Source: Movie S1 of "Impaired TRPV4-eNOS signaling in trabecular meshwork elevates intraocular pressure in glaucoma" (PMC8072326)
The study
The authors study TRPV4, a calcium-permeable cation channel, in cells of the trabecular meshwork, the eye tissue that controls fluid outflow and so eye pressure. They compare primary human cells from normal and glaucoma donors.

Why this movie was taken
It belongs to the recordings of TRPV4 calcium signals in cultured cells; the label "Glaucoma" indicates cells from a glaucoma donor. Single grayscale panel: fluo-4, a calcium dye that is brighter when calcium rises, by spinning disk confocal microscopy with a 60x objective. In these recordings cells were generally treated with cyclopiazonic acid (blocks calcium uptake into internal stores) and the TRPV4 activator GSK1016790A (3 nM). The file has no descriptive caption, so whether activator, fluid flow or both were applied here, and when, is unsure. The printed clock runs from 0 to 77 s; the paper gives acquisition at 30 frames per second, but the interval between movie frames is not stated. No scale bar.

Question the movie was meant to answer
Does fluo-4 signal change in these cells during the recording, and if so where, when and for how long?

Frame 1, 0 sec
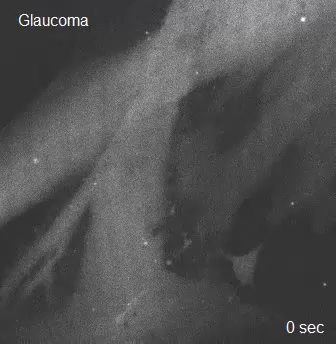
Trabecular meshwork cells from a glaucoma donor lie here as long, flattened bodies that cross and send out tapering, forked processes. In the eye, such cells cover the beams that aqueous humour filters through, and they adjust outflow resistance, and so pressure, through contraction, adhesion and matrix turnover. TRPV4 in their membrane is known to open to mechanical stimuli or to the agonist GSK1016790A, letting calcium run down its steep gradient into the cytosol. In endothelium, a few channels opening together produce brief, confined calcium rises called sparklets. Cyclopiazonic acid, if used here as in the related recordings, stops SERCA pumps refilling the endoplasmic reticulum, so store release contributes less and entry across the membrane is easier to isolate. The test is whether these cells still generate such entry, locally or cell-wide.

At the start, the cells appear to be at a low, even calcium level: fluo-4 is diffuse through the large cells and their processes, with no broad hot spot or wave front. Dimmer neighbours may simply be thinner, out of focus or less loaded with dye. The few sharp points, some lying outside obvious cell bodies, are probably trapped dye or debris; only their behaviour over time could identify calcium events.

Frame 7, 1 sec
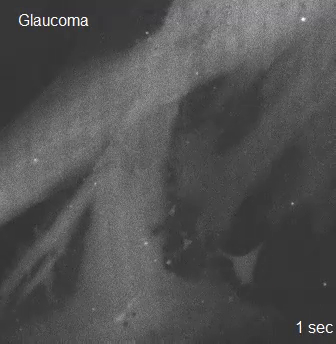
The cells show no wave or flare over this first second, but fluo-4 is not quite steady everywhere. The lower cell and the crossing lose roughly a tenth of their signal above background, while the left part of the upper cell does not fall with them. Bleaching would dim every cell, so a small focus shift is likelier, although a real fall of calcium in one cell looks the same with a single-wavelength dye. Calcium leaking in is probably being removed, with plasma-membrane pumps carrying much of the load if cyclopiazonic acid has disabled SERCA.

The sharp points keep their places, which favours trapped dye or debris, although several dim a little. In endothelium, TRPV4 sparklets last only about 0.04 to 0.5 s (PMC7139994), whereas these points persist. One second without an event cannot show that the channels are silent, since openings can be sparse.

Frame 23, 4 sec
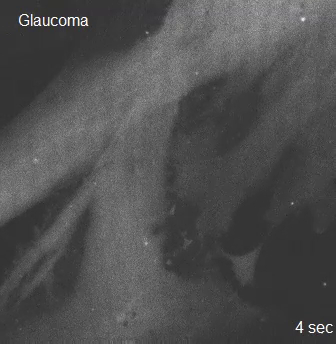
The cells produce no sparklet or wave through the fourth second, but the lower cell, its forked processes and the crossing go on dimming, and the lower cell is now about a fifth below its starting signal. The left part of the upper cell and the lower cell's far margin hold nearly level. Loss in one cell but not its neighbour argues against bleaching; the focal plane slipping away from the lower cell fits best, and calcium being pumped out of that cell alone is the alternative.

A rounded knob at the lower cell's margin, facing the gap, fades smoothly in place and has lost about a third of its brightness since the first frame. This could be the tail of a local calcium rise that began before recording, or a bleaching dye particle; without its onset neither can be proved. If GSK1016790A is already present, it has not yet driven a visible cell-wide rise; if it is not, this is simply rest.

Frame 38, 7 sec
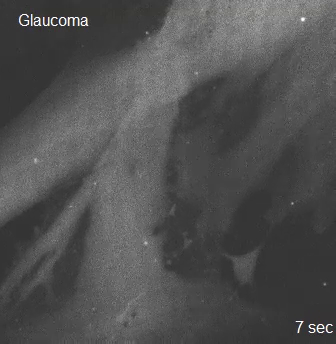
The lower cell and its forked processes now regain brightness, by about 15% above background since 4 s, and the crossing rises with them. The gain is slow and cell-wide, with no origin or spreading front, so it is neither a sparklet nor a wave. Over the same seconds the left part of the upper cell dims slightly, the strip where the two cells meet becomes more distinct and a fine ridge emerges in the lower cell near its small dark, vacuole-like spots.

One cell brightening as its neighbour dims fits the focal plane moving back into the lower cell better than calcium entry, which need not dim a neighbour. A slow calcium rise confined to the lower cell cannot be excluded with fluo-4 alone. Outlines barely move, so contraction is not evident. The knob at the lower cell's margin keeps fading while the cell beside it brightens, so its decline is a separate, local change.

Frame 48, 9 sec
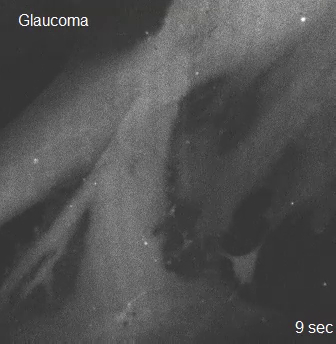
The lower cell, its processes and the crossing continue to brighten, the lower cell now standing about 30% above its 4 s low, while the left part of the upper cell loses several percent. No patch of cytoplasm rises and decays on its own. The border of the lower cell can now be traced further up across its neighbour, so the gain comes with a sharper edge.

The strip between the borders matches the outlines of both cells, so it is most likely a true overlap, where two layers of dye-filled cytoplasm add together; it brightens because the lower cell's share does. Focus settling into the lower cell explains the opposite changes and the sharpening best, although a slow calcium rise limited to that cell remains possible. The knob at the lower cell's margin is down to less than half its starting brightness. Whether agonist is present remains unknown.

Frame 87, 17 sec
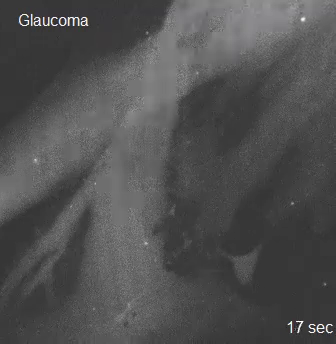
The lower cell reaches its brightest near 13 s, over a third above its 4 s low, then loses about a sixth of that by 17 s; its forked processes and the crossing follow. The left part of the upper cell does the reverse, dimmest near 13 s and recovering afterwards, and the dim neighbour stays level. A rise and fall lasting over ten seconds, mirrored in the cell next door, fits focus moving into and out of the lower cell better than TRPV4 entry. A slow calcium swing in that cell alone could still add to it.

The smooth blocks that appear by 16 s have square edges that ignore cell borders, so they are video compression, and they could now hide a small sparklet. The overlap strip does not flare independently of the lower cell, which supports two stacked layers. Outlines hold their shape, so no contraction is visible. If agonist is already present, it has not produced a rise shared by all the cells.

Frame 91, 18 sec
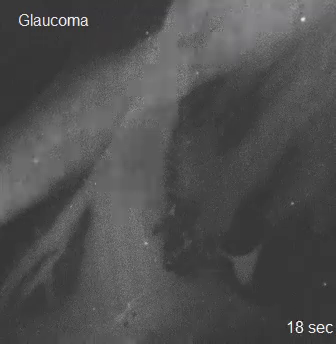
The lower cell and the crossing keep dimming between 17 and 18 s, the lower cell by about 15%, while the left part of the upper cell brightens slightly. No patch flares, and the outlines and forked processes hold still, so there is no sign of contraction. The opposite changes in neighbouring cells again suggest focus leaving the lower cell, though calcium falling in that cell could contribute.

The sharp point in the upper-left cell becomes softer and dimmer by 18 s, but this is not convincing as the decay of a sparklet: it has been present since the start, and it blurs just as compression smooths the cytoplasm around it. The same smoothing now covers much of the large cell below the overlap, so a brief TRPV4 opening there could be lost, whereas a strong, cell-wide rise should still show. The interval argues against a large agonist response so far, but says little about single channels.

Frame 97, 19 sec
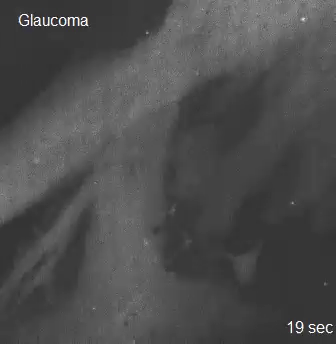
The lower cell and the crossing fall a little further by 19 s, the lower cell now being well over a third dimmer than near 13 s, with no patch of cytoplasm rising. The abrupt change at the end of this interval restores some grain to the upper cell while smoothing the dim neighbour and the forked processes; it happens in one step across unrelated cells, so it is a video refresh rather than TRPV4 entry. The slower dimming began before it and is mostly confined to the lower cell, the crossing and the far end of the upper cell, so the refresh does not explain it all.

The crossing now stands out less because the lower cell's own signal has dropped, as expected if two layers add there. Focus shift remains the likeliest cause; a calcium fall in the lower cell is possible. The point in the upper-left cell is faint but still in place, which fits trapped dye. Outlines hold, so no contraction is visible.

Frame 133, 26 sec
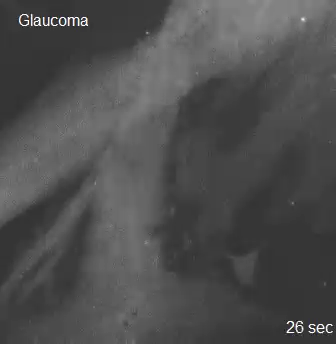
The lower cell and crossing stay dim until about 24 s and then brighten, the lower cell by roughly 15% by 26 s, together with the forked processes and the far end of the upper cell. The left part of the upper cell does not join in. These are the same parts that rose and fell together earlier, so the gain is probably not compression alone, even though the video is heavily smoothed; renewed focus on the lower cell fits best, and a small calcium rise there cannot be excluded. No patch rises and decays separately, and 26 s without a rise shared by all cells argues against strong TRPV4 activation so far.

Between 22 and 24 s the forked processes look thinner, the small triangular fragment loses its fine tips and the faint clusters beside the lower cell soften, all in about one step. Simultaneous change in separate structures fits a video refresh better than retraction; the large cells' outlines hold, so contraction is not evident.

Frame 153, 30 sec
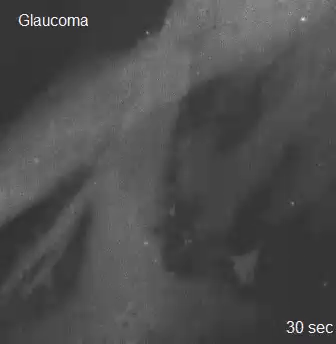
The lower cell, the crossing and the far end of the upper cell dim again through 30 s, the lower cell by about a tenth from its 26 s level. The fall is spread over several seconds, with only part of it at the video refresh between 28 and 29 s, so it looks like another turn of the slow change that has followed the lower cell since the start. Focus shift is the likeliest cause; calcium removal in that cell would look similar. No patch of fluo-4 rises and decays, and no wave crosses the long bodies.

At the refresh the triangular fragment regains its pointed tips and the point in the upper-left cell sharpens again, so the earlier thinning was not retraction, and that point is persistent, probably trapped dye. The lower cell's border can still be followed a short way across the upper cell, with the crossing slightly brighter than the cytoplasm beyond it, as overlap predicts. Any sparklets may be lost in the smoothing.

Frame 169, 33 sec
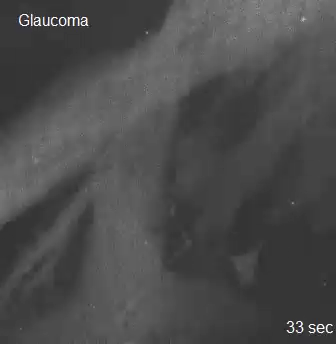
The lower cell continues to dim through 33 s and reaches its lowest level so far, about 15% down since 30 s; the crossing, the forked processes and the far end of the upper cell fall with it. The left part of the upper cell stays nearly level. Part of the fall is a slow drift, and part arrives in one step within the last second, when a video refresh also blurs the lower cell's border and dims the point on its margin. There is no origin or spread, so no TRPV4 opening need be invoked; focus leaving the lower cell best explains the drift, with calcium extrusion from that cell a weaker alternative.

The crossing blends into the upper cell as the lower cell dims, which two stacked layers would also do. The point in the upper-left cell persists, as trapped dye would. Outlines hold, so contraction is not evident. Brief sparklets could be lost between refreshes.

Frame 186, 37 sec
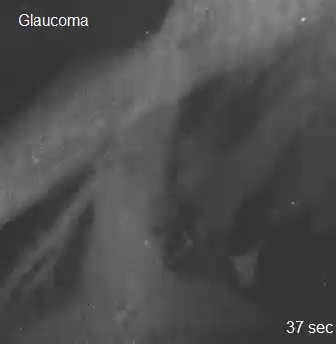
The lower cell starts to recover between 33 and 37 s, brightening by nearly a fifth, and the crossing and forked processes rise with it. The left part of the upper cell barely changes. A TRPV4 sparklet would be confined and fade within a fraction of a second, and a response of all the cells to agonist should not spare half the upper cell. The rise is gradual and falls between video refreshes, so compression blurs it but probably does not create it. Focus moving back into the lower cell fits the earlier pattern best; a slow calcium rise limited to that cell remains possible.

The point on the lower cell's margin regains most of the brightness it lost at 33 s, again together with the cell, while a speck in the gap fades. The forked processes and outlines hold, so contraction is not evident, and no separate patch of cytoplasm rises and decays.

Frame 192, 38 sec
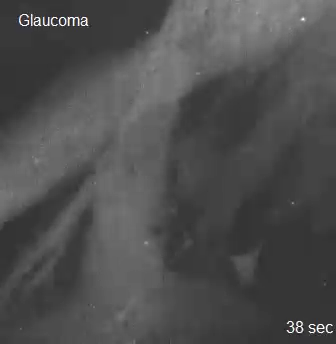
The lower cell and the crossing keep brightening through 38 s, bringing the lower cell about a third above its 33 s low. Two sharp points come back into view at the same time: one on the edge of the upper cell beside the crossing, the other at the base of the forked processes. Both were present when the recording began and had faded by 33 s, so they are reappearing rather than opening for the first time. Neither has a spreading halo, so trapped dye or particles regaining focus fit better than TRPV4 sparklets.

The lower cell's border also becomes traceable across the upper cell, and a small dark slit emerges in its neck. Brightness, edges and fixed points recovering together strengthen the focus reading, although some calcium rise in the lower cell cannot be separated from it. There is no wave and no contraction of the outlines.

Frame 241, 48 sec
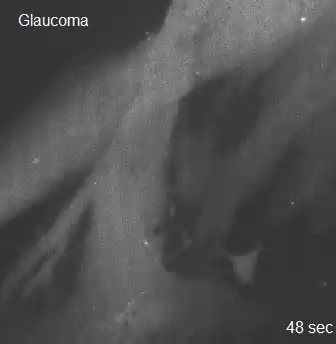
The lower cell brightens further, by about a sixth between 38 and 48 s, and the crossing with it, while the left part of the upper cell loses nearly a tenth. No sparklet or wave appears in either. The lower cell's margins and the triangular fragment become crisper as that signal grows. Brightening with sharper edges in one cell and dimming in its neighbour again fit the focal plane settling into the lower cell; a small calcium rise there cannot be ruled out.

The points on the upper cell's edge and at the base of the forked processes are still in place ten seconds after they reappeared. TRPV4 openings of the sparklet type fade far sooner, so these are more likely trapped dye or particles. The crossing stays brighter with its grain partly restored, as stacked cytoplasm would. Outlines hold without visible contraction, and any agonist response shared by all the cells has yet to appear.

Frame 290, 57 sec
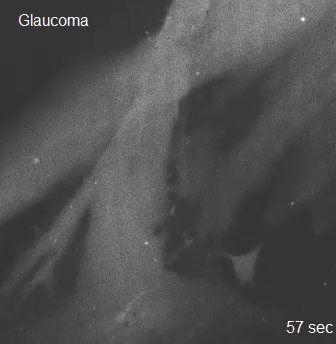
The cells again pass nine seconds without a sparklet or wave. The lower cell dips slightly near 52 s and recovers to its highest level since about 13 s, while the left part of the upper cell drifts down to its dimmest so far. This opposite behaviour repeats what happened near 13 s and favours focus over a calcium rise, which need not dim a neighbour. Even grain returns to the large cells over about a second around 56 to 57 s, giving a clear view, and no hot spot that smoothing had hidden is revealed.

The lower cell's border, gradually clearer from about 52 s, now runs continuously across the upper cell, and the upper cell's edge shows through it. Both outlines bound the brighter crossing, so it is very probably stacked cytoplasm. The lower cell's clustered specks resolve into a slender ridge, perhaps a membrane fold. Faint points along the forked processes emerge with the refresh, so they cannot be timed as calcium openings.

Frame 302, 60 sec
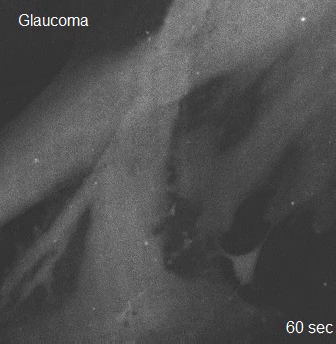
The lower cell dims by about 15% between 57 and 60 s, and the crossing and processes with it, while the left part of the upper cell brightens by nearly a tenth. The video is now well detailed, so this opposite change is not compression. It fits the focal plane leaving the thick lower cell, and thin cytoplasm comes into view at the same time: the dim neighbour gains texture, and the dark gaps beside it acquire smooth, curved borders. Part of that extra detail is also restored video. A calcium fall in the lower cell could add to the dimming, but no wave or local rise appears.

The triangular piece now sends tapering arms along those curved borders toward its neighbours, so "fragment" was probably the wrong word: it looks more like a tethered cell process. Concave edges between attachment points would fit cytoplasm under tension, as expected of contractile meshwork cells, although no pulling is visible.

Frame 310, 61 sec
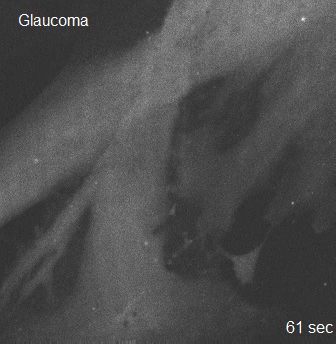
The lower cell keeps dimming through 61 s, losing roughly another tenth in about a second and a half, and the stacked crossing and the forked processes fall by a similar share. No patch of cytoplasm rises and fades. The left part of the upper cell stays level, so bleaching alone does not explain the loss; focus leaving the lower cell remains likelier than a calcium fall confined to it.

The points at the base of the forked processes and on the upper cell's edge dim while the lower cell's border across the crossing softens. They fade in place with the cytoplasm, without a preceding rise or halo, so focus fits better than channels closing. The tethered process keeps its outline, so no contraction is visible.

The movie shows about five images per clock second. A sparklet lasting a few tenths of a second would occupy one or two of them and a shorter one could fall between, so single openings could still be missed.

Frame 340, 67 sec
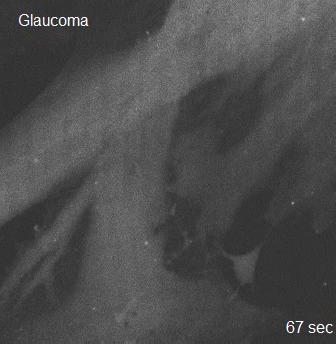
A fine side branch of the outermost forked process produces the recording's clearest candidate for local calcium entry. Its tip, faintly visible beforehand, brightens abruptly as the clock turns to 63 s, reaching over three times its earlier signal within about 0.4 s, then fades smoothly and has lost nearly half of the gain by 67 s. The rise stays in the tip; the stalk and the process beside it hardly change. No other fixed point jumps with it and video detail is steady, so a refresh or focus shift does not explain it.

Fast onset, slow decay and confinement fit calcium entering a small compartment and clearing slowly, perhaps because a thin neck isolates it or SERCA is blocked. It outlasts endothelial sparklets, about 0.04 to 0.5 s (PMC7139994), so it is not a single brief TRPV4 opening, and nothing here identifies the channel. A dye-filled particle sticking there and then bleaching is the main alternative.

Meanwhile the lower cell and crossing keep dimming slowly, and thin strands beside them become clearer, again as focus drift would do.

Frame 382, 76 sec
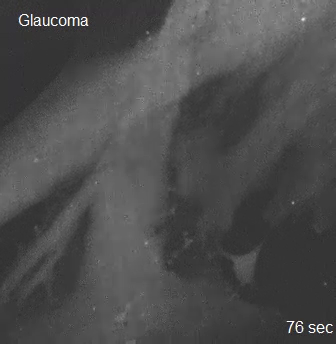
The lit tip beside the forked processes goes on fading in place: half its gain is gone by 68 s, about five seconds after onset, and most of it by 72 s. This smooth decay after one abrupt rise is what clearance of local calcium would look like, although a bleaching particle would also fade. It does not spread, and the process carrying it does not brighten.

The lower cell and crossing reach their dimmest near 70 to 71 s and then regain about a quarter by 76 s, starting before the video smooths again, while the left part of the upper cell hardly changes; this again fits focus better than calcium. The point on the upper cell's edge, dimmed at 61 s, stays weak and in place, as a fixed particle would.

No rise shared by all the cells has appeared. That does not rule out agonist: in other trabecular meshwork cells, 25 nM GSK1016790A took two to three minutes to reach its calcium peak (PMC9008486). Nor can this be assigned to glaucoma from one recording.

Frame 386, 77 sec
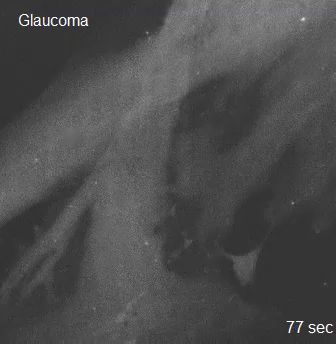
The cells near the end of the recording with no wave and no new local rise, and the lower cell holds the level it recovered by 76 s. The side-branch tip that lit at 63 s is back close to its earlier faintness. Grain returns across all the cells in one step late in this second, a compression refresh, and uncovers no stored-up calcium rise. A small patch in the upper cell then loses its grain without clearly brightening, so it is not a convincing TRPV4 sparklet.

With detail restored, a brighter band follows the upper cell's edge through the crossing, again fitting stacked cytoplasm. The tethered process regains its fine arms, the strands beside the lower cell rejoin and its specks line up as a ridge again, so their earlier break-up was probably lost detail.

Outlines hold, with no visible contraction. Bulk calcium probably stayed near rest apart from any slow change hidden in the lower cell's drifting brightness.

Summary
Trabecular meshwork cells adjust aqueous outflow, and so eye pressure, partly through contraction and adhesion. TRPV4 is known to admit calcium when activated, while pumps and exchangers remove it. In this movie the glaucoma-donor cells show no wave and no rise shared by all cells up to the last frame at 79 s. They do show two kinds of change.

First, a tiny side branch of the outermost forked process brightens abruptly at 63 s, to over three times its earlier signal within about 0.4 s, and loses half the gain in about 5 s. A knob at the lower cell's margin fades with a similar half-time from 0 to about 12 s and never recovers; its onset, if any, preceded the recording.

Second, the lower cell, its processes and the crossing brighten and dim slowly together, low near 4, 33 and 70 s and high near 13 and 57 s, ranging almost twofold above background. The left part of the upper cell often moves oppositely, and fixed points in different cells follow the swing, so focus drift is the likeliest cause; a calcium component in the lower cell cannot be excluded. Outlines held, without visible contraction.

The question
Yes, fluo-4 signal changes, mostly not in a way that can be called calcium. The best local candidate is the side-branch tip: onset 63 s, half gone by 68 s, mostly gone by 72 s, confined to the tip. It lasts much longer than endothelial TRPV4 sparklets of 0.04 to 0.5 s (PMC7139994), and a sticking, bleaching particle is the main alternative. Compression from about 15 to 56 s and after 73 s would hide a similar event.

The companion normal-donor recording, at the same image rate, shows what a clear response looks like: its bright spindle-shaped cell more than doubles, rising from about 29 s, and a process lights up locally at 52 to 53 s and fades within seconds. Nothing of that size occurs here. Still, one field from each donor type cannot establish a glaucoma effect. Agonist and flow timing are unknown, and in other trabecular meshwork cells 25 nM agonist took two to three minutes to reach its peak (PMC9008486).

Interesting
1. The side-branch tip may be a calcium compartment isolated by a thin neck. I am confident of the abrupt rise and slow decay, unsure that it is calcium or TRPV4. Repeating with a TRPV4 blocker, and with a calcium-insensitive dye alongside fluo-4, would test this.

2. The lower cell's slow brightness swing looks like focus drift, since its neighbour often dims as it brightens. I am fairly confident, but a slow calcium oscillation could be mixed in. A ratiometric dye or repeated z-stacks would separate the two.

3. Two cells appear to stack at the crossing, where both borders show at 57 s, and a triangular process with concave edges and fine arms looks tethered under tension. I am fairly sure of overlap and shape, unsure of coupling or force. Membrane, junction and actin labels, calcium uncaging in one cell, and laser cutting of one arm would test these.

